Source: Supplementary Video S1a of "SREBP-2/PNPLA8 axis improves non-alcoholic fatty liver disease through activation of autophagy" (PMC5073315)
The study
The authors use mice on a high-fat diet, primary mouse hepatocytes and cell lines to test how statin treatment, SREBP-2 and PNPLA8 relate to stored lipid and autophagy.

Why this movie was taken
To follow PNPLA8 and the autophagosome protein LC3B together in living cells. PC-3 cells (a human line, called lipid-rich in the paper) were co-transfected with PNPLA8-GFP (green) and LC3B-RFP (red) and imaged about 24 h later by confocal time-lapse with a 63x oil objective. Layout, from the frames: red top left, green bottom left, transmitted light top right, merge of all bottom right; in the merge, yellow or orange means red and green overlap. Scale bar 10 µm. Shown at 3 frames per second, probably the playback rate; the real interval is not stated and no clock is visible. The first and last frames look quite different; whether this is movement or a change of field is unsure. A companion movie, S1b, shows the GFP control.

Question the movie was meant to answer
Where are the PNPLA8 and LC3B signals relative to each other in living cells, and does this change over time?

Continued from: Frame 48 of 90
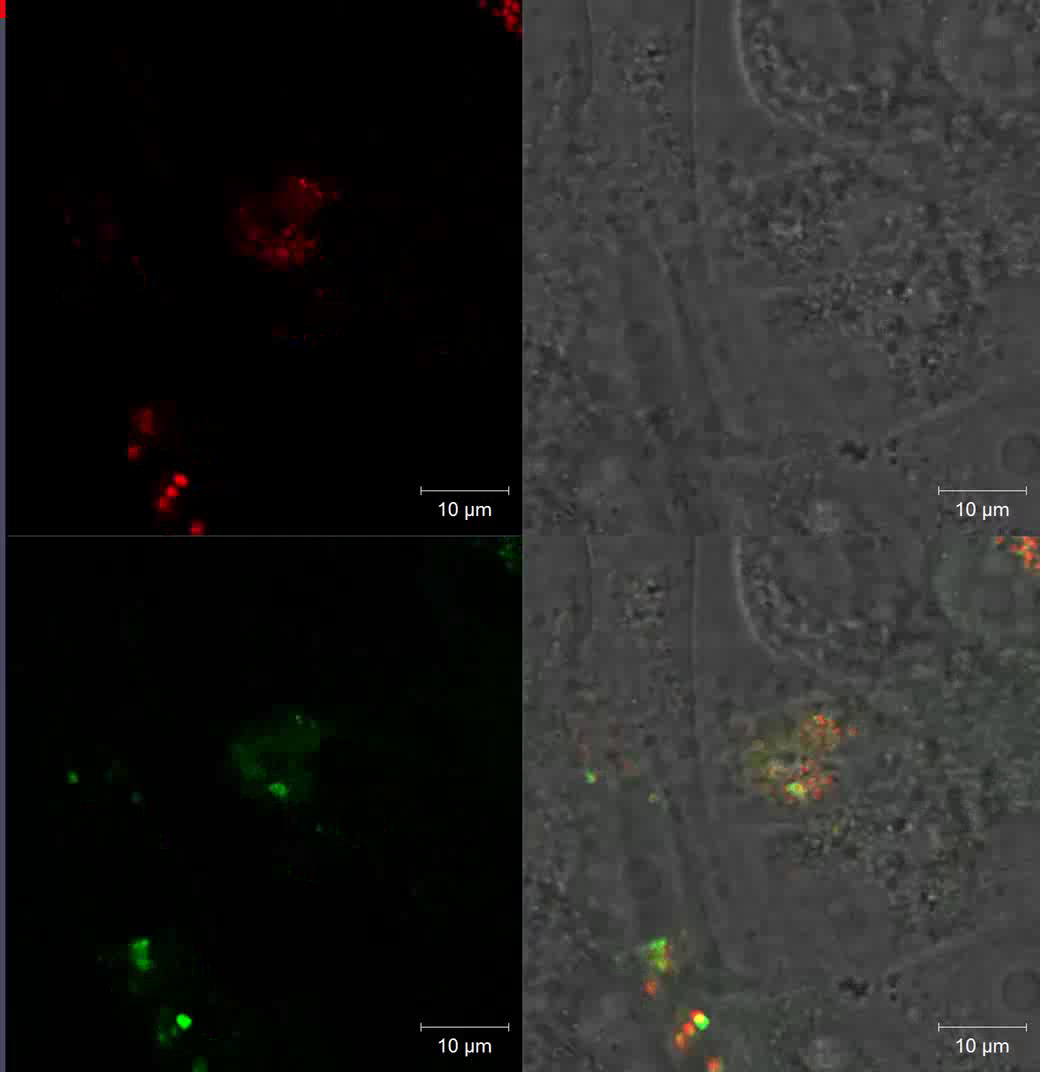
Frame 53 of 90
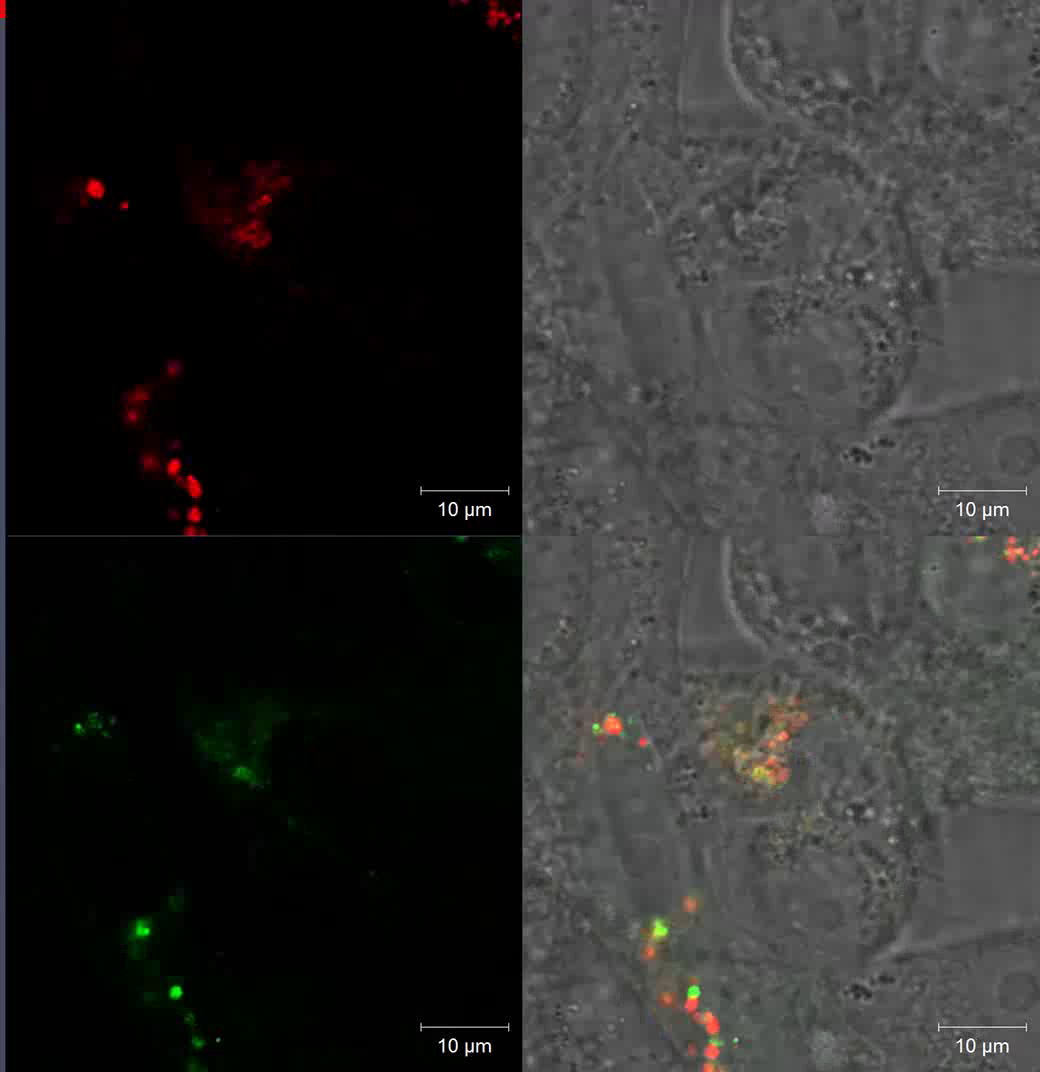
PNPLA8 stays with a subset of LC3B structures while more LC3B bodies gather beside the lower nucleus. About eight form a curved chain some 18 µm long by the end, up from about six, through transport, new bodies or entry into focus. PNPLA8 is strong on only two sites. On the upper one, LC3B brightens again and overlaps it closely for two frames before they part, so last note's LC3B dimming was reversible. The second PNPLA8 focus ends at the edge of an LC3B body, fitting a docked vesicle or surface patch better than shared contents.

In the adjoining cytoplasm, LC3B returns within one frame, so lasting LC3B release now looks unlikely. It ends as a body about 2 µm across with several small PNPLA8 puncta around it, probably docked at its surface.

The granular cell's PNPLA8 focus persists, then spreads and dims among LC3B puncta. Its outer edge rounds up against a clear gap, suggesting it is pulling back from its neighbour, though focus also shifts.

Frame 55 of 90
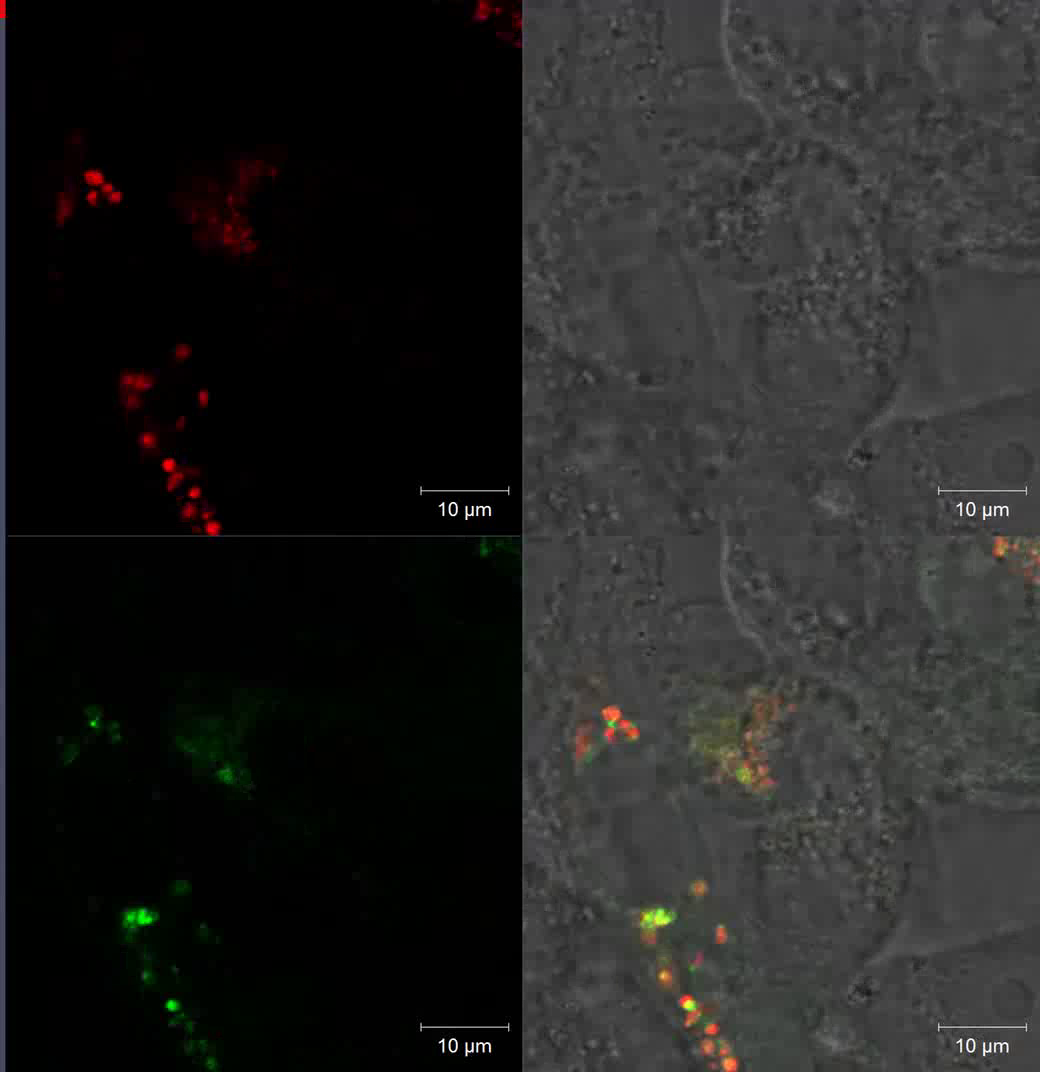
PNPLA8 reaches more of the LC3B chain beside the lower nucleus. Its two bright foci first dim together while many LC3B bodies stay visible, then strong PNPLA8 returns within one frame. It now covers a paired structure about 3 µm wide at the upper site and overlaps one compact LC3B body lower down, where it had previously sat at the edge. Weaker PNPLA8 marks several other bodies in the row, so my "subset" partly reflected brightness and focus. This rapid recovery argues against lasting acid quenching or degradation; vesicles re-docking or turning through the focal plane fit better.

In the adjoining cytoplasm, the large LC3B body gives way to an elongated group and then to a cluster of about four bodies, with a PNPLA8 focus at their junction. That could be a shared contact site, and the large body was probably a tight cluster.

The granular cell keeps its PNPLA8 focus at the edge of its LC3B puncta, beside hazier PNPLA8, so overlap there remains partial.

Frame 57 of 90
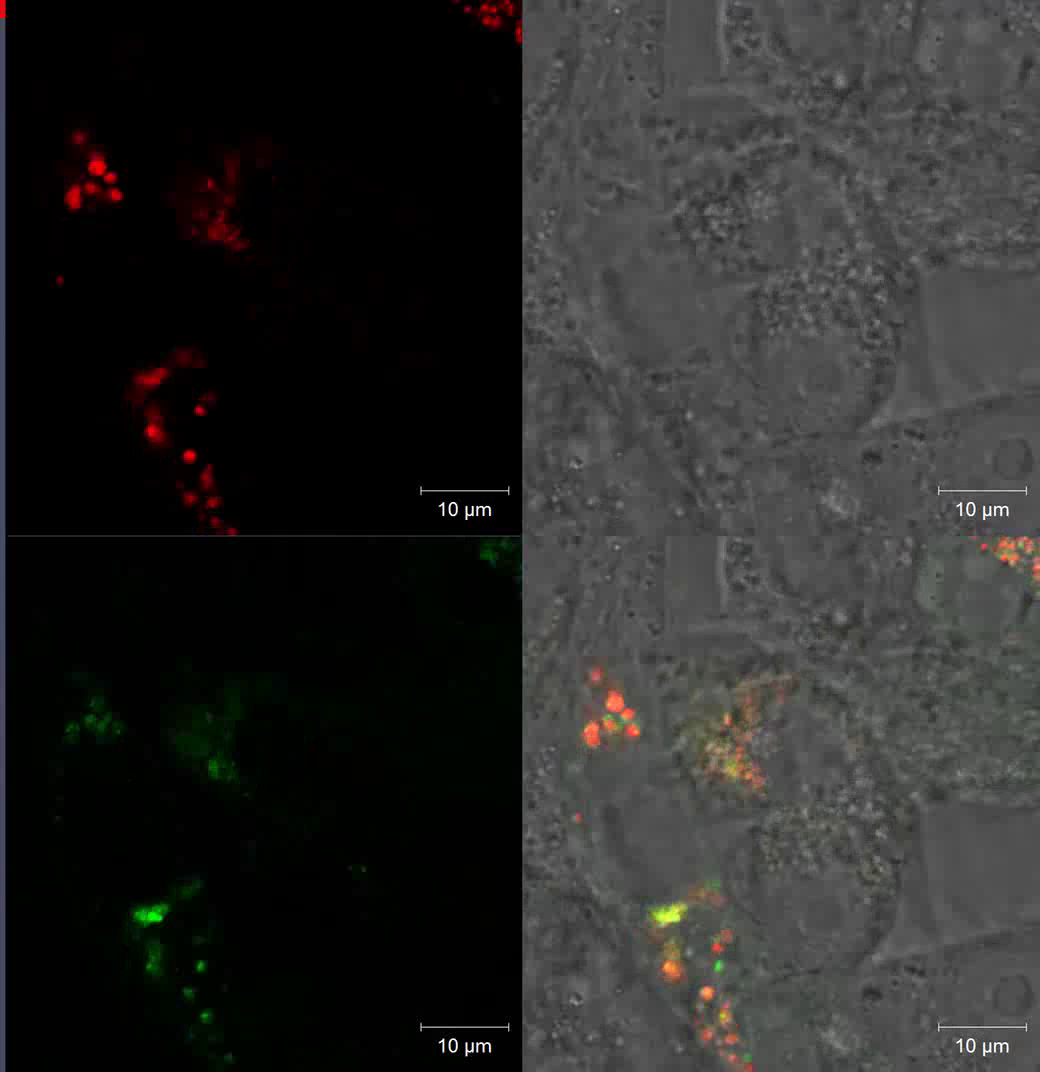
PNPLA8 holds on to one LC3B structure while its association with others stays changeable. At the upper site beside the lower nucleus, the paired structure becomes an elongated body about 4 µm long, and both proteins follow its shape. Overlap sustained through this reshaping supports attachment to the same membranes or a tightly packed vesicle cluster.

Lower in the chain, the compact LC3B body loses its bright PNPLA8 focus within one frame. Several small PNPLA8 puncta then appear, some overlapping LC3B and one lying almost alone, close to LC3B bodies but not on one. This fits PNPLA8-bearing vesicles that dock and part, although the whole frame also brightens, so some faint puncta may merely have become visible.

In the adjoining cytoplasm, the single PNPLA8 focus gives way to several weaker ones among five or six LC3B bodies, making a unique contact site less likely. What looks like one LC3B punctum with faint PNPLA8 moves about 2 µm away from the cluster. The granular cell's PNPLA8 focus persists at the edge of its LC3B patch.

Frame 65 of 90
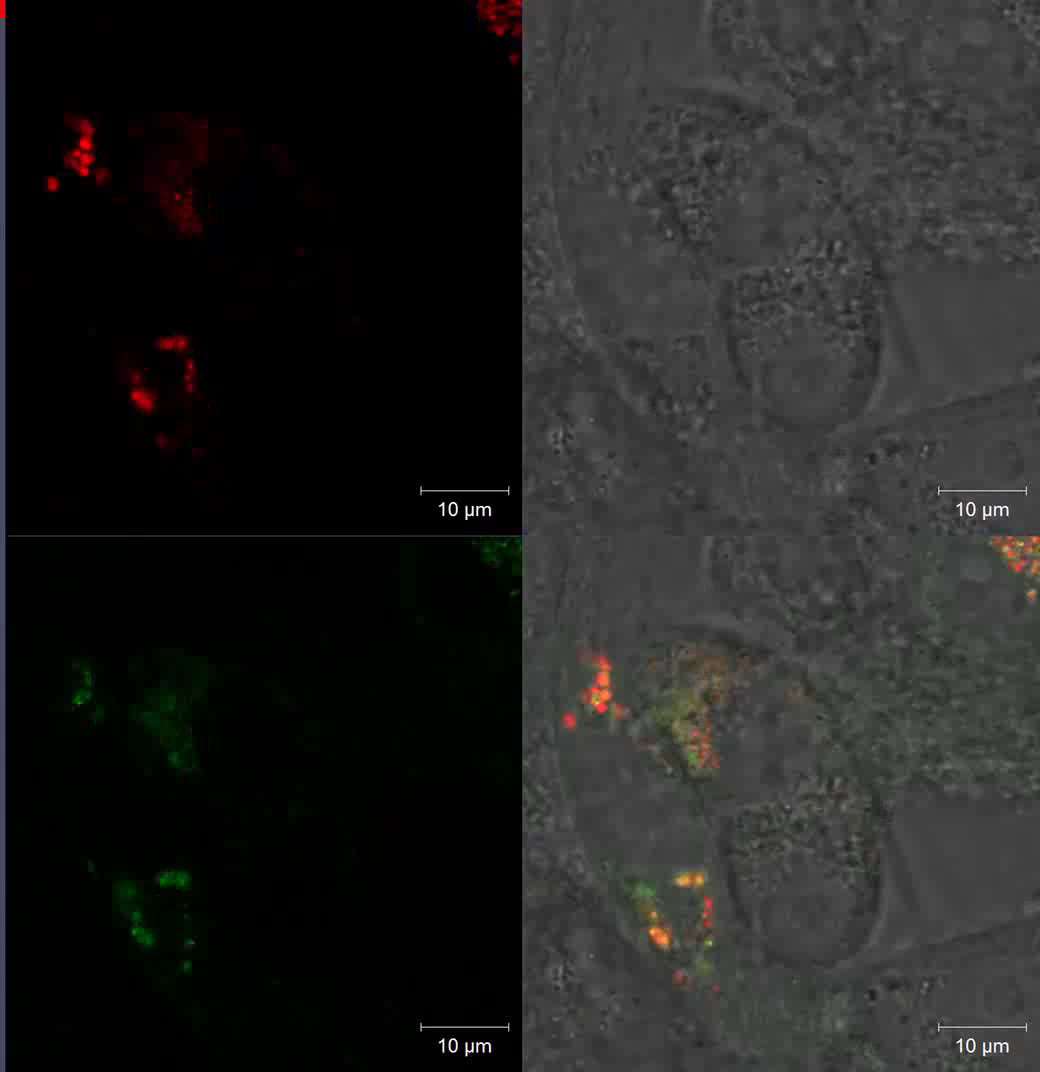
PNPLA8 shifts from one dominant site to weaker, shared labelling on several LC3B structures beside the lower nucleus. The elongated upper body keeps its bright PNPLA8 for most of the interval, alternately stretched and compact, while LC3B overlaps it unevenly and weakens. PNPLA8 there then falls to about a third within one frame and leaves a haze, as other LC3B bodies nearby show moderate PNPLA8 overlap. The frame as a whole does not dim at that step, so the drop is local. Dispersal of a vesicle cluster, exchange of PNPLA8-bearing vesicles, or the body turning or sinking out of the focal plane could produce it; the chain's lower end also disappears. The site I treated as stable is therefore long-lived rather than permanent.

Lower in the chain, the nearly solitary PNPLA8 punctum comes to lie against LC3B bodies, and mixed bodies appear there later, which fits docking without proving that they fused.

In the adjoining cytoplasm, the LC3B bodies pack into a cluster twice and loosen again, with small PNPLA8 spots touching or overlapping them, and the group ends as a mostly LC3B-rich row. The granular cell's patch shifts about 4 µm along with its granules, so the cell probably carries it; PNPLA8 there becomes hazier beside fine LC3B puncta.

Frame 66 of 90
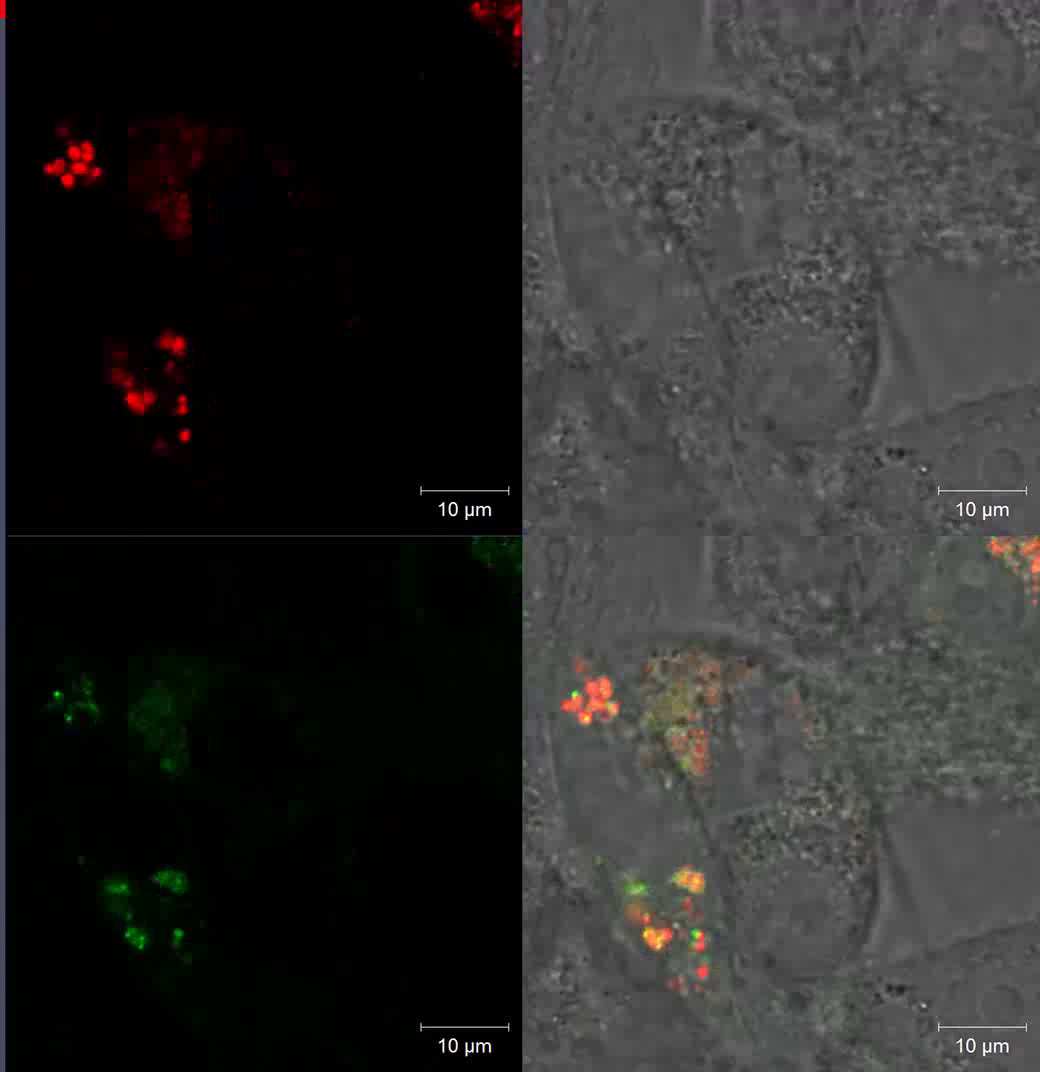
LC3B bodies in the adjoining cytoplasm gather again, and PNPLA8 marks only parts of the group. In one interval their row becomes a compact rosette of about six or seven bodies, roughly 6 µm across, and a punctum that had stood apart probably joins it. The frame before was dimmer in every channel, so part of the apparent gain is imaging, but the change of arrangement is real. PNPLA8 sits as small foci, one almost alone at the outer edge and others overlapping LC3B bodies. This fits small PNPLA8-bearing vesicles or surface patches docked on clustered autophagic structures better than a shared interior; the bodies stay distinct, so fusion is not shown.

Beside the lower nucleus, both proteins still overlap broadly on two sites, one of which rounds up from a bar into a body about 3 µm wide. A PNPLA8 patch close to where the dominant site had been stays poor in LC3B, so PNPLA8 also occupies other membranes, or this is that site after its LC3B has gone. The thin row opposite shows fewer, brighter LC3B bodies, one with a PNPLA8 spot against it, through regrouping or the brighter frame. The granular cell's patch remains hazy and only partly overlapping.

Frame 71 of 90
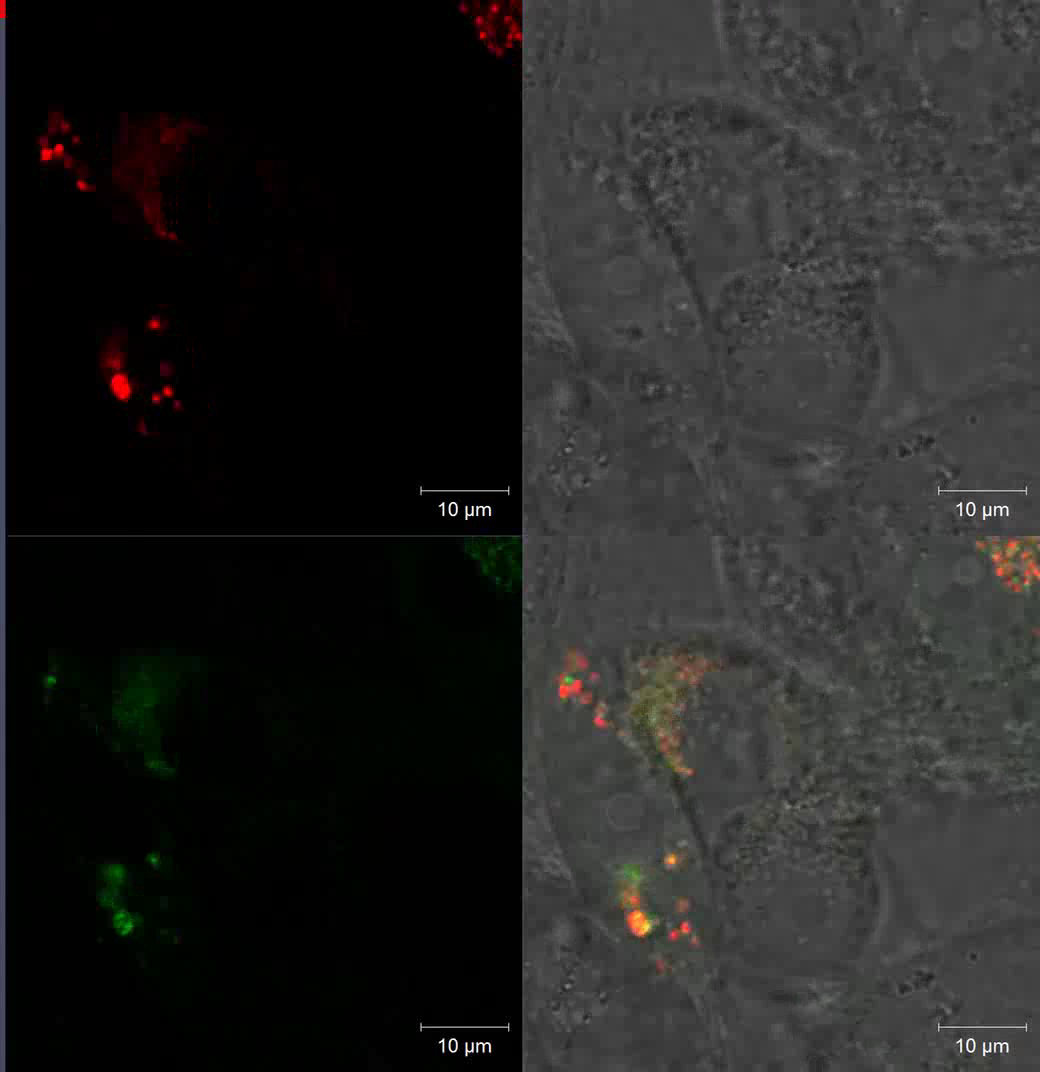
PNPLA8 and LC3B hold together on one large body beside the lower nucleus while the vesicles around it rearrange. This body compacts into an oval about 3 µm long and keeps both proteins throughout. Its PNPLA8 is patchy and at times rim-like at a nearly constant level, which again suggests PNPLA8 on the surface of a vesicle or tight cluster. LC3B covers the oval so brightly that the display saturates, so a rim or patches in LC3B would be hidden. The other broadly overlapping site elongates, breaks up and leaves a small punctum that still carries both. The PNPLA8-rich, LC3B-poor patch flares for one frame and returns to haze. Along the thin row, PNPLA8 foci come and go, ending mostly as LC3B, consistent with brief docking or focal changes.

In the adjoining cytoplasm, the rosette opens into a loose string about 9 µm long, supporting reversible clustering without fusion. PNPLA8 ends mainly on one spot there.

The granular cell's patch tapers along its nucleus, with LC3B puncta weighted toward the nuclear side and PNPLA8 haze farther out, so the two probably mark partly different membranes.

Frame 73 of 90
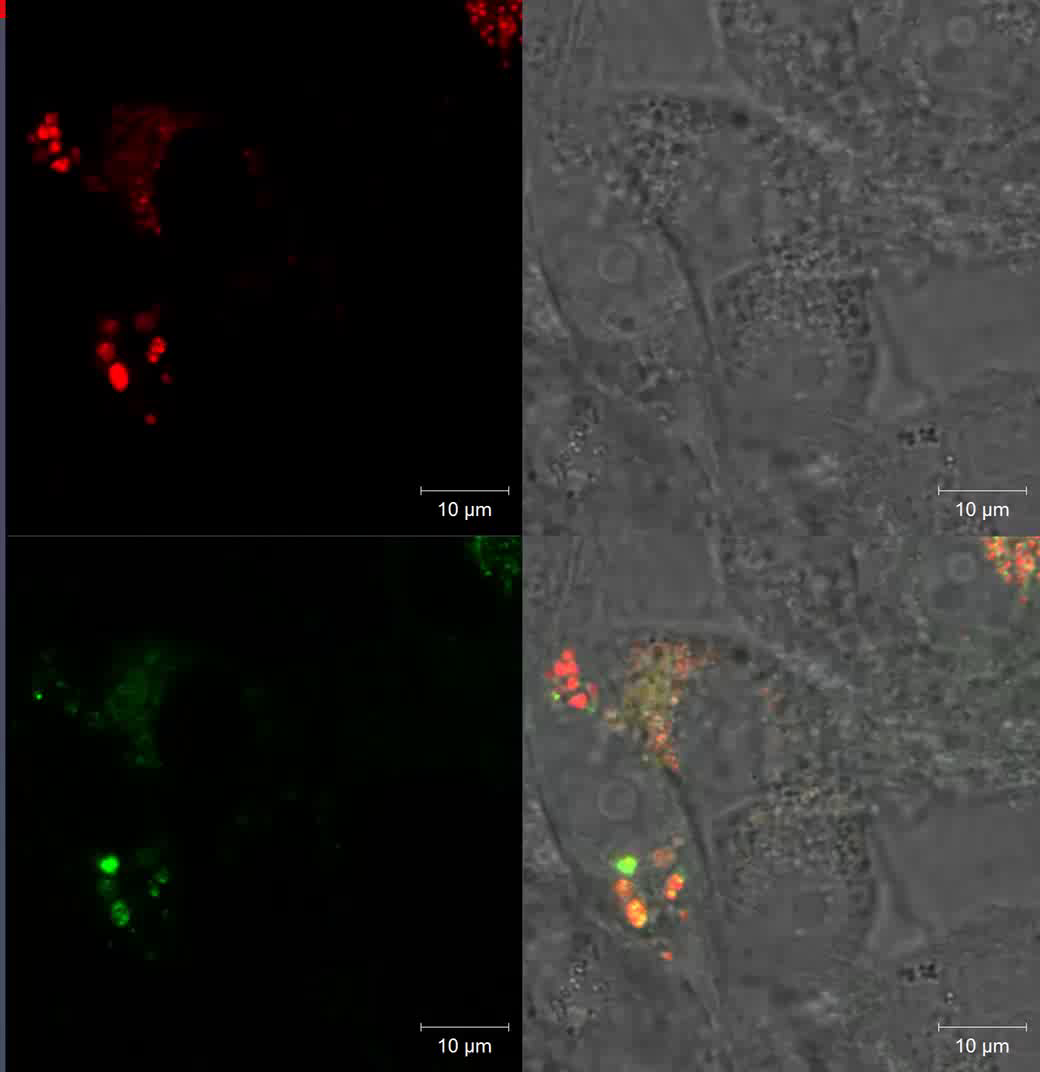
PNPLA8 builds up strongly on a structure that has little LC3B, while the bodies carrying both proteins persist beside it. The hazy patch above the large oval near the lower nucleus first becomes a compact body with weak LC3B, then within one frame at least doubles its PNPLA8 to become a bright body about 2 µm across, with LC3B hardly changed. PNPLA8 on the neighbouring oval stays level at the same time, so the rise is local and not a brighter exposure. A PNPLA8-rich vesicle moving in, a membrane turning into the focal plane, or added PNPLA8 could each produce it. High PNPLA8 thus recurs at this site after the earlier flare.

The oval keeps LC3B throughout with patchy PNPLA8. Opposite, the small LC3B bodies acquire PNPLA8 spots and end as a tight group with PNPLA8 partly at their edges, fitting docking.

In the adjoining cytoplasm, the string gathers again into a cluster about 6 µm long. PNPLA8 ends as small spots on its margin, further evidence for reversible clustering and peripheral contact. The granular cell's partial overlap is essentially unchanged.

